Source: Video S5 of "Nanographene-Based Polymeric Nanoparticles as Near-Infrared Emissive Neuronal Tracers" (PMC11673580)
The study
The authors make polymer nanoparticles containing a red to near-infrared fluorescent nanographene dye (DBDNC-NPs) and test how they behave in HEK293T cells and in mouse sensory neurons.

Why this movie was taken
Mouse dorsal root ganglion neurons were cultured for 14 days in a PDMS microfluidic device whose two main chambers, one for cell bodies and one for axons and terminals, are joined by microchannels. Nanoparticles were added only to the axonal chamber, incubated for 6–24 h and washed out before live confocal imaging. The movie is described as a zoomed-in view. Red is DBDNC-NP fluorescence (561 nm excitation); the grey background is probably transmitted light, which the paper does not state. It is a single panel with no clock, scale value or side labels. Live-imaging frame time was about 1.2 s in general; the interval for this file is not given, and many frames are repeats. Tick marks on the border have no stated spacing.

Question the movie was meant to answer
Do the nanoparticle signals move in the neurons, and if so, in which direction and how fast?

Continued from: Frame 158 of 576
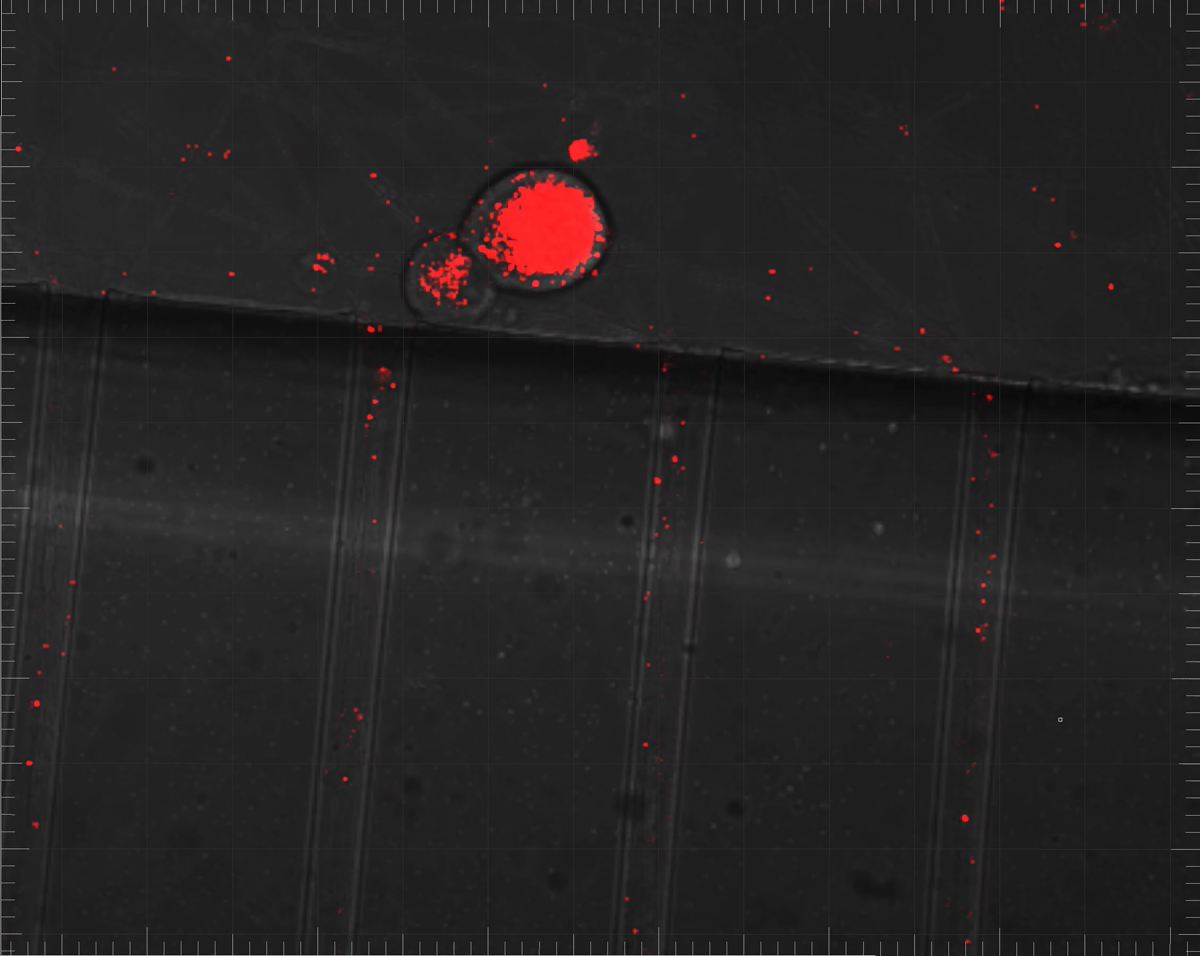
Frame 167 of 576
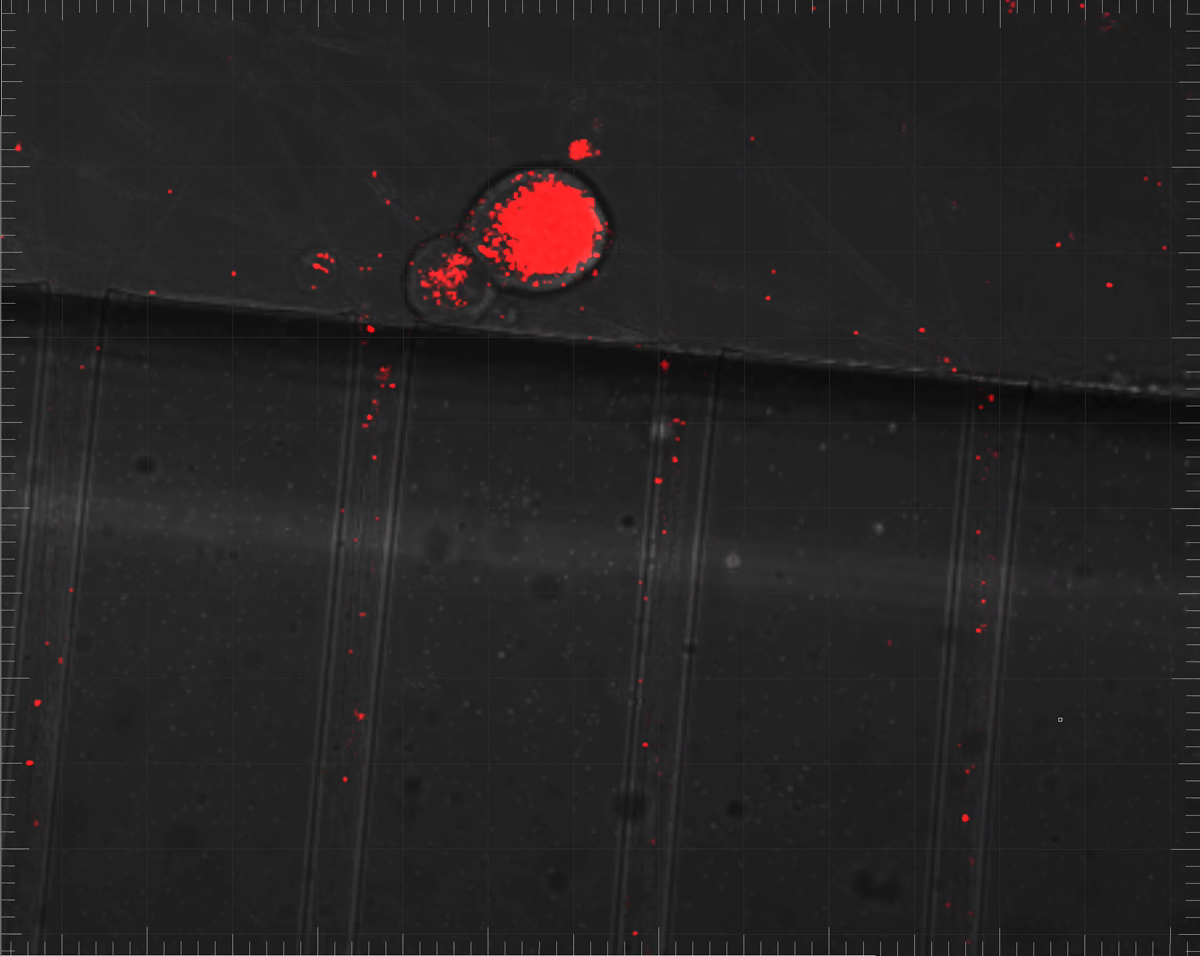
The axons keep their bright cargo parked and change only a few fainter compartments. In the channel beside the somata's own, the punctum at the mouth grows brighter and a second punctum appears beside a parked one just inside, both late in the interval. Passing endosomes may have stopped next to tethered lysosomes, closer than the optics can separate at the mouth. Fusion, or an organelle rising into focus, would look the same, and no approach is visible.

An approach is visible beyond the farthest channel's mouth, where the second punctum again closes on the halted first one along the same process, moving away from the channel, then stops beside it. This probable retrograde run is the clearest directed movement in the interval.

The cluster inside the channel nearest the somata, the third punctum in the smaller cell's neurite and the deep bright punctum in the farthest channel all hold. The chamber's loose row vanishes early, while the large soma's store recedes slightly on the side away from the smaller cell, so there is no visible net delivery.

All of this matches the interval 72 frames earlier, so these are probably the same events replayed, and they add no independent evidence.

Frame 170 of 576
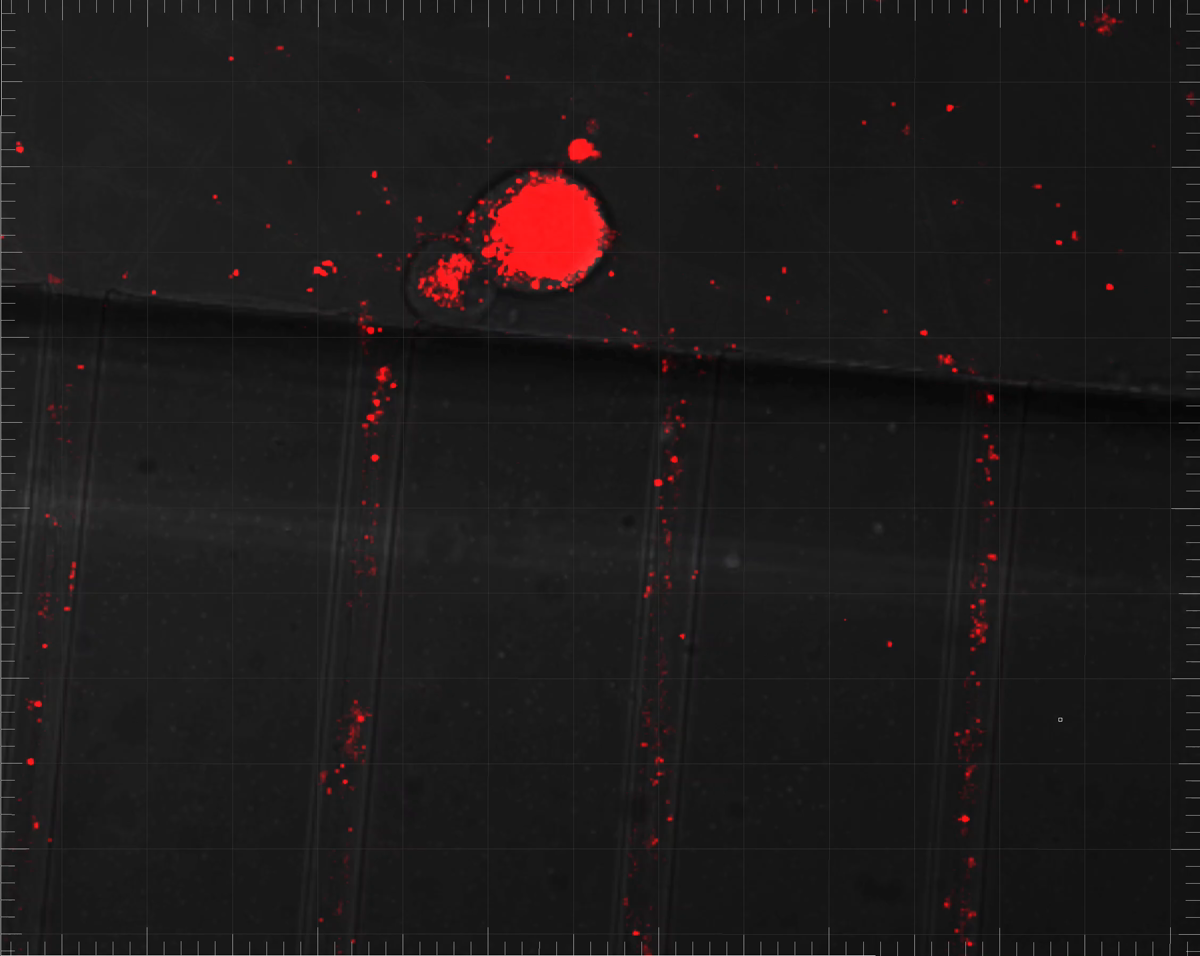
The neurons did not take up a new load of nanoparticles here. Faint compartments return together in all four axon channels, both cells and the chamber while transmitted-light detail dims, for the third time at exactly 72-frame spacing. Eight such cycles fill the 576 frames, so the movie is almost certainly one recording looped.

The step therefore compares the recording's end with its start. The large soma holds less visible signal at the end than at the start, most simply through bleaching; net delivery, if any, was too small to offset it. The main puncta inside the channel nearest the somata, the bright pair in the next channel and three puncta on the smaller cell's neurite occupy nearly the same sites at both ends, supporting tethered lysosomes.

My earlier reading of late stops at the next channel's mouth and just inside it now looks weaker: both sites already hold puncta at the start, so the same organelles may have returned to focus or detection. A reset cannot itself show direction or speed. The directed runs I described therefore each count once.

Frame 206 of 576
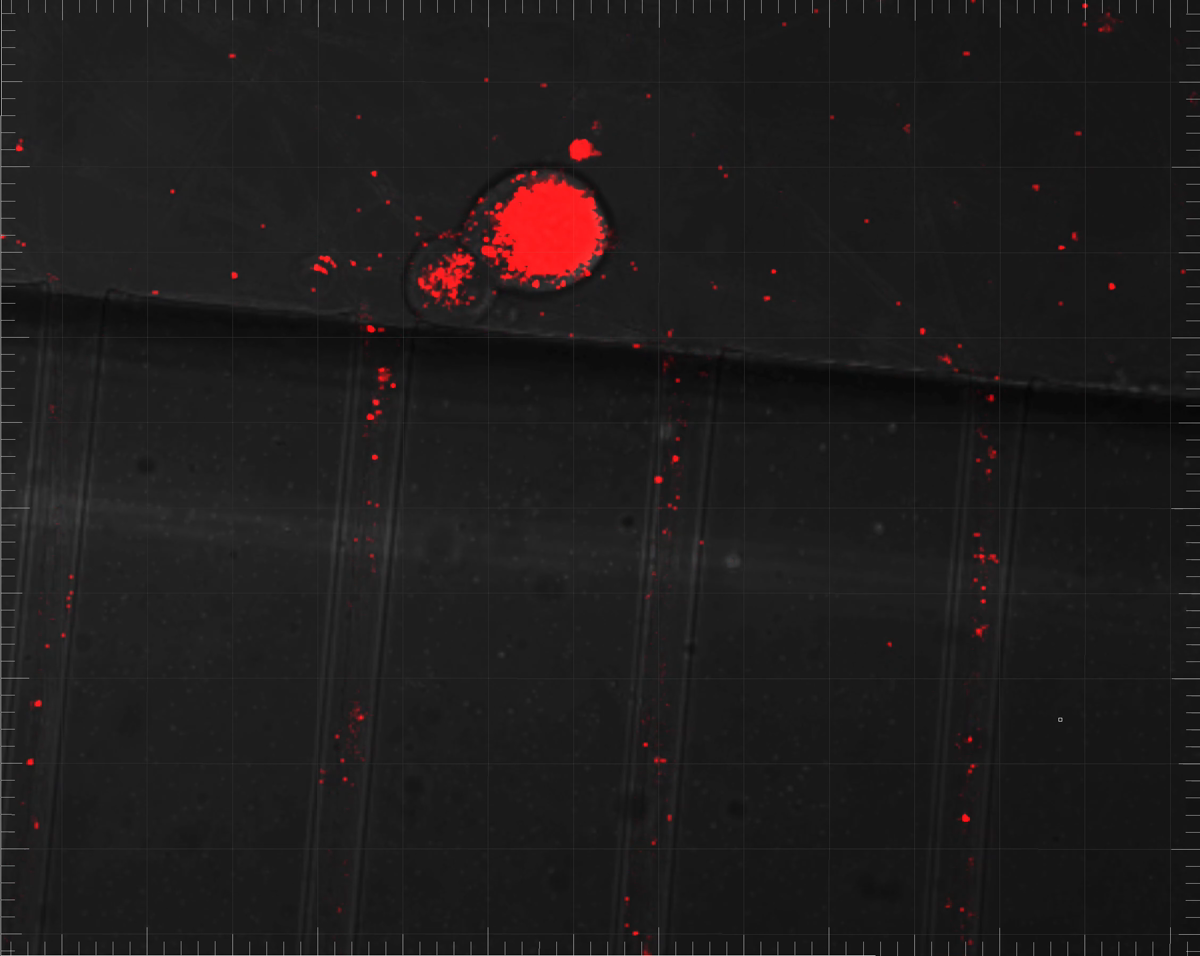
The axons and both cells run through the same fade for the third time: dim nanoparticle compartments drop out in all four channels while bright ones stay parked. As part of the loop, this adds no independent evidence of transport. The deep group in the channel nearest the somata again dims largely in place, and the large soma's store draws in at its rim. The punctum that approaches the soma's underside from the next channel's mouth halts outside the cell, so delivery into the soma is still not seen.

Some faint puncta flicker in and out during the decline, as expected if they hold little dye and sit near the detection limit. The survivors, including the cluster inside the channel mouth and three puncta on the smaller cell's neurite, are probably dye-rich lysosomes. Transport endosomes may carry less dye and fade from view first, so my earlier statement that movement is confined to a minority of compartments may underestimate the mobile fraction. One mover is an exception. The compartment that reverses along the far chamber process is among the brightest puncta, so a large load does not by itself stop transport.

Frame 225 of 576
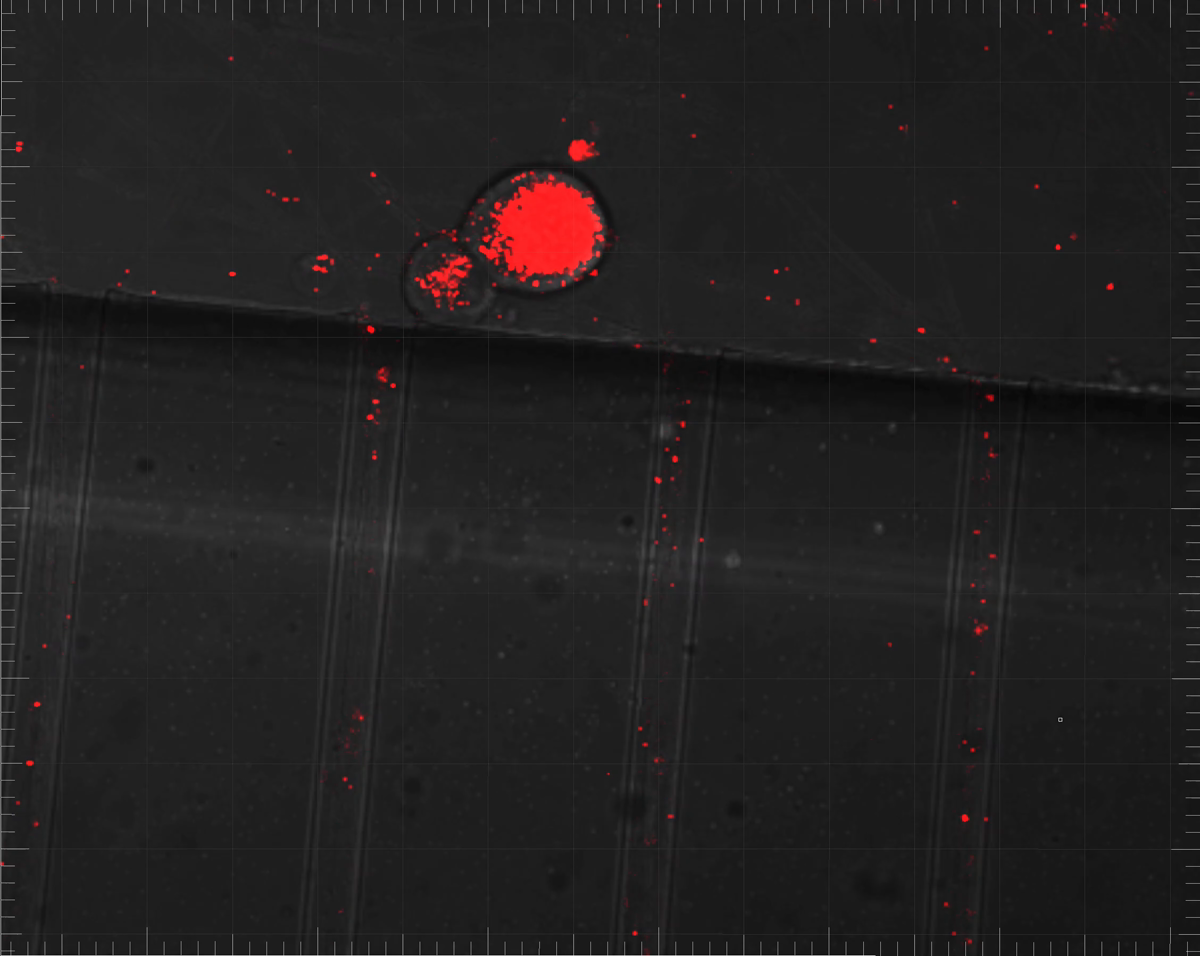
The axons keep their brightest cargo parked while faint compartments fade or flicker. This is the same stretch of the loop as the one ending at frame 153, so it adds no independent evidence. In the channel beside the somata's own, the steady punctum near the mouth stays put, and a second one again appears just on its mouthward side at the end, probably a separate endosome stopping there, or one rising into focus.

Puncta briefly line the gap below the cluster nearest the somata, then go without a traceable run. By contrast, the string in the opposite outermost channel can be followed as it moves axonward together. At the farthest channel's mouth, a punctum sets off into the chamber, probably retrograde. Movements in opposite directions thus coexist among these axons, although a sliding axon could account for the slow string.

On the smaller cell's neurite, only the outer two puncta hold steadily. Those nearer the cell come and go, so I overstated the third as a tethered lysosome. The large soma's store again recedes at its rim, consistent with bleaching.

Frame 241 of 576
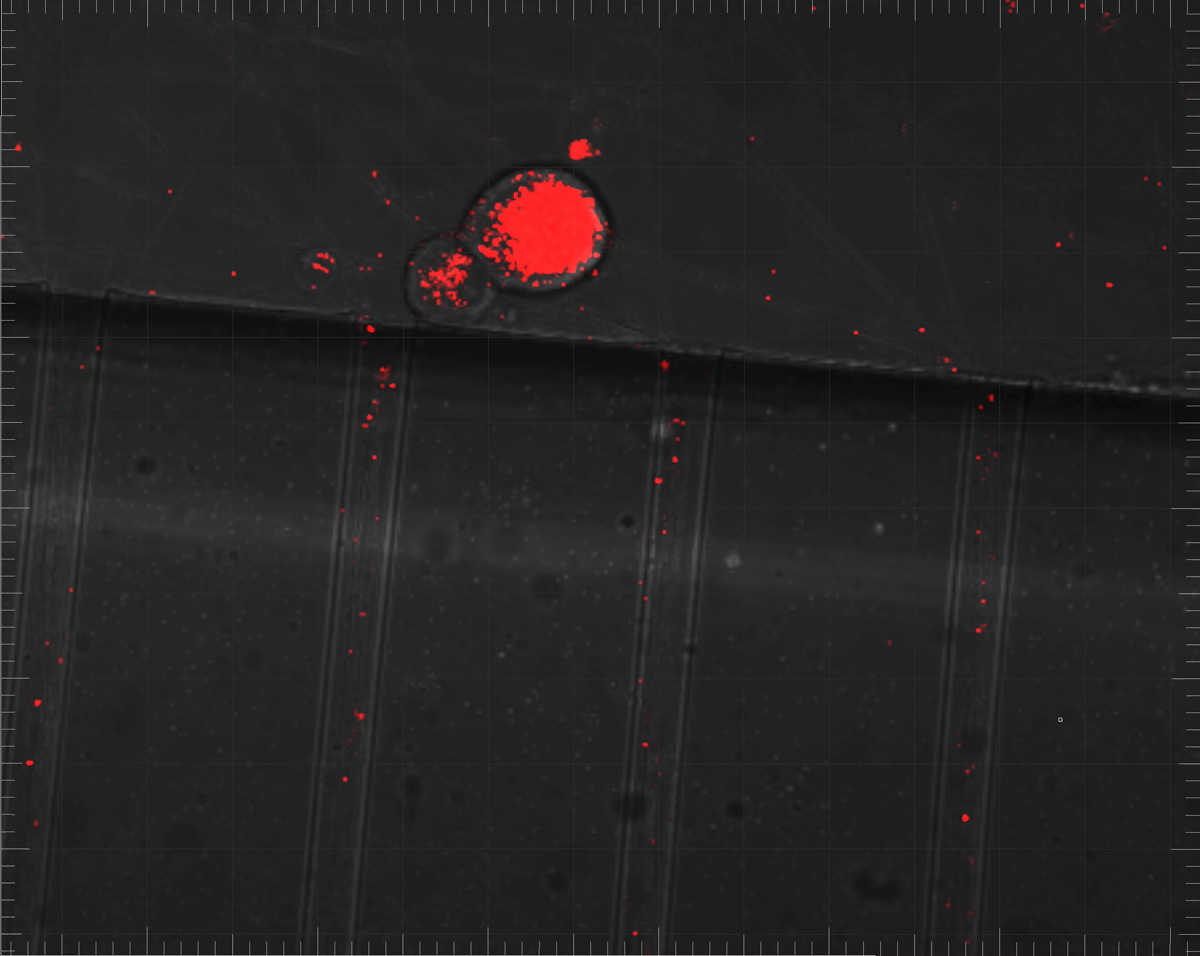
The axons reach the end of the looped recording with their main cargo still parked. In the channel nearest the somata, the upper cluster and the lone punctum below it hold, as does the deep bright punctum in the farthest channel, where dimmer neighbours fade.

Late on, a few faint puncta appear in the previously sparse stretch between that cluster and the deeper group. These could be dynein-driven endosomes crossing the gap, but they do not step toward the mouth, and dye-poor organelles near the detection limit would look similar. Beyond the farthest channel, however, two puncta do run in turn away from the mouth, slow down and park side by side, the probable retrograde pair of earlier cycles. The smaller cell's neurite regains its third punctum. That site is occupied at both ends of the recording but empty partway through, which fits a halting place or one flickering organelle.

The chamber's loose group regroups, shifts and vanishes as before, and the large soma's store recedes on the side away from its neighbour. These are replayed events, so they add no independent evidence, and the unknown exposure interval still leaves speed open.

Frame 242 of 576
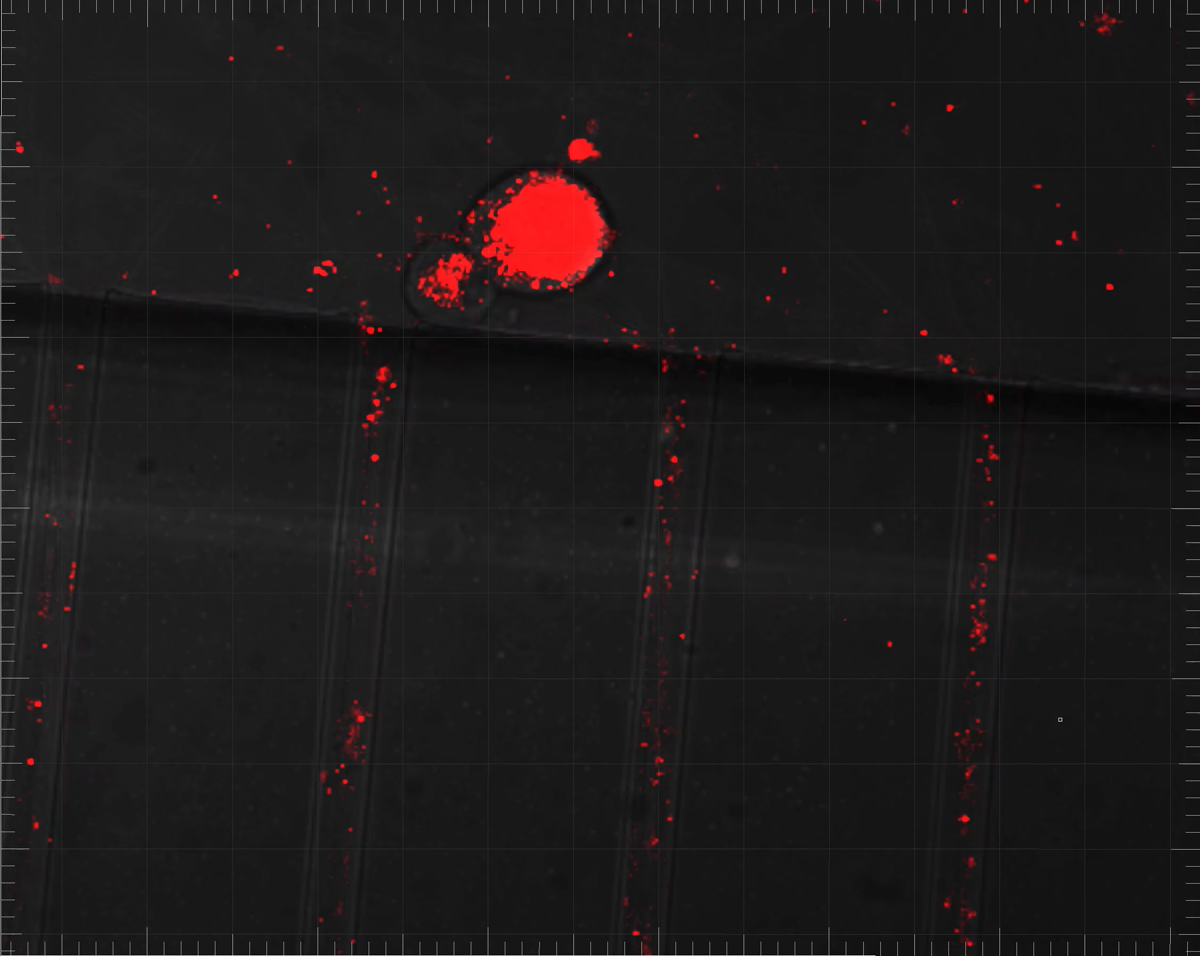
The neurons did not take up new cargo here. Faint nanoparticle compartments return together in all four axon channels and both cells, for the fourth time at 72-frame spacing, so the loop has reset from the recording's end to its probable start.

The reset again allows an end-to-start comparison. In the channel nearest the somata, the upper cluster and the lone punctum below it match almost exactly, as do the bright pair in the next channel and three puncta along the smaller cell's neurite. Their offset is no more than a few percent of the large soma's width, about a micrometre or less if that soma is 20–40 µm across. Such little net displacement suits lysosomes that are tethered or have balanced motors.

The smaller cell's puncta are clumped at the start and looser at the end, so its organelles probably rearrange locally, although loss of dim ones contributes. These parked compartments have essentially zero net velocity. By contrast, the deep end of the string in the opposite outermost channel ends the recording about two-fifths of a soma width farther axonward than it began, so the parked state is not shared by all axonal cargo.

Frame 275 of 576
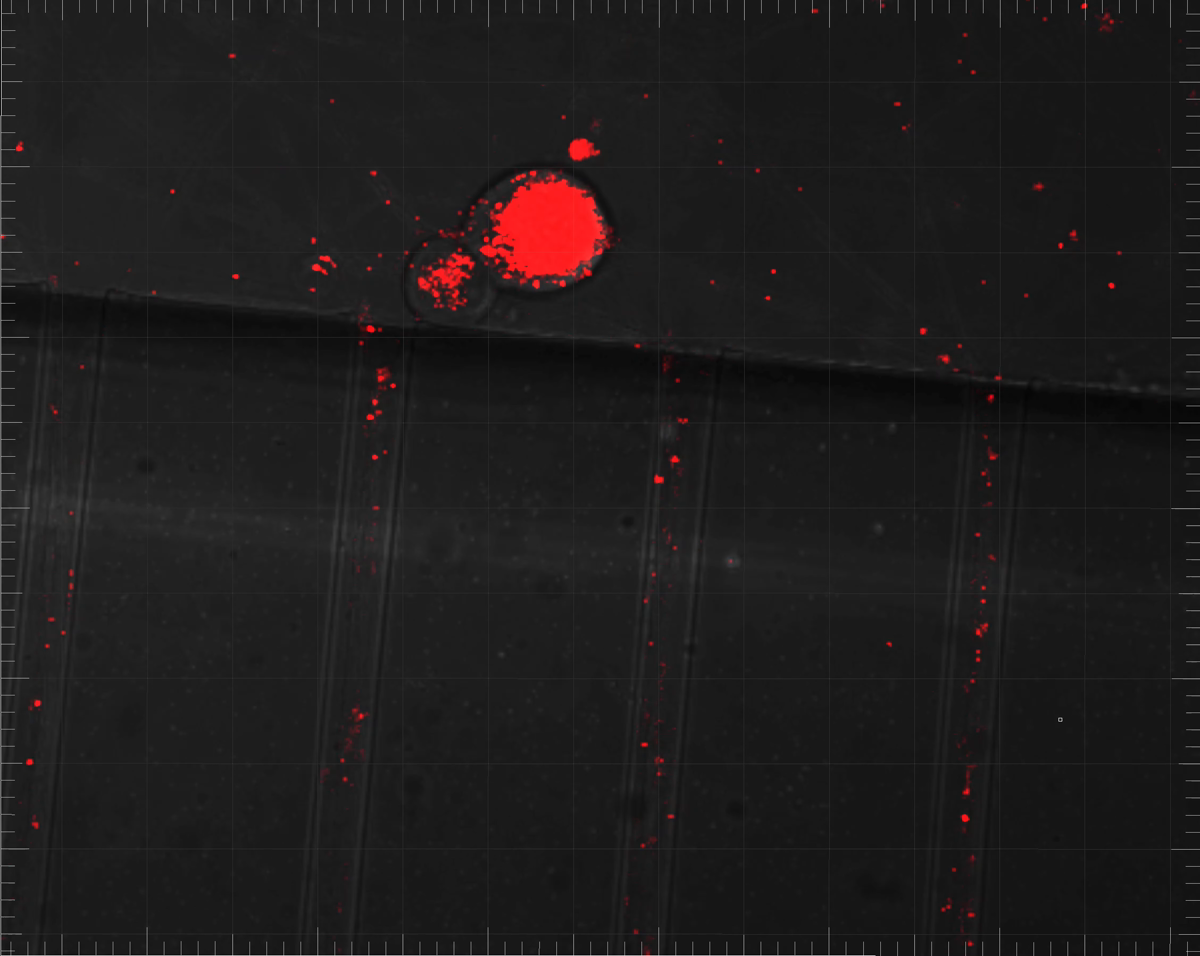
The axons keep their bright cargo parked while that cargo itself loses signal, which argues against organelles simply leaving. In the channel nearest the somata, the uppermost compartment of the cluster fades from a solid spot to a grainy one at the same site, most simply through bleaching. The neighbouring channel's bright pair holds too. Farther in from that pair, a short string of puncta appears and is largely gone by the end. This could be passing endosomes or dye-poor ones flickering at the detection limit. All this replays an earlier stretch of the loop, including the punctum stepping toward the next channel's mouth and the bright compartment running back and forth along the far chamber process.

The large soma's store resolves into separate puncta on the side facing the smaller cell, supporting dye held in lysosomes or late endosomes rather than free in the cytosol. Organelle cargo should leave the nucleus dark, but none is visible, probably because saturation and out-of-focus organelles hide it. The soma's signal therefore cannot measure small deliveries. Individual runs show direction, but without the exposure interval they give no speed.

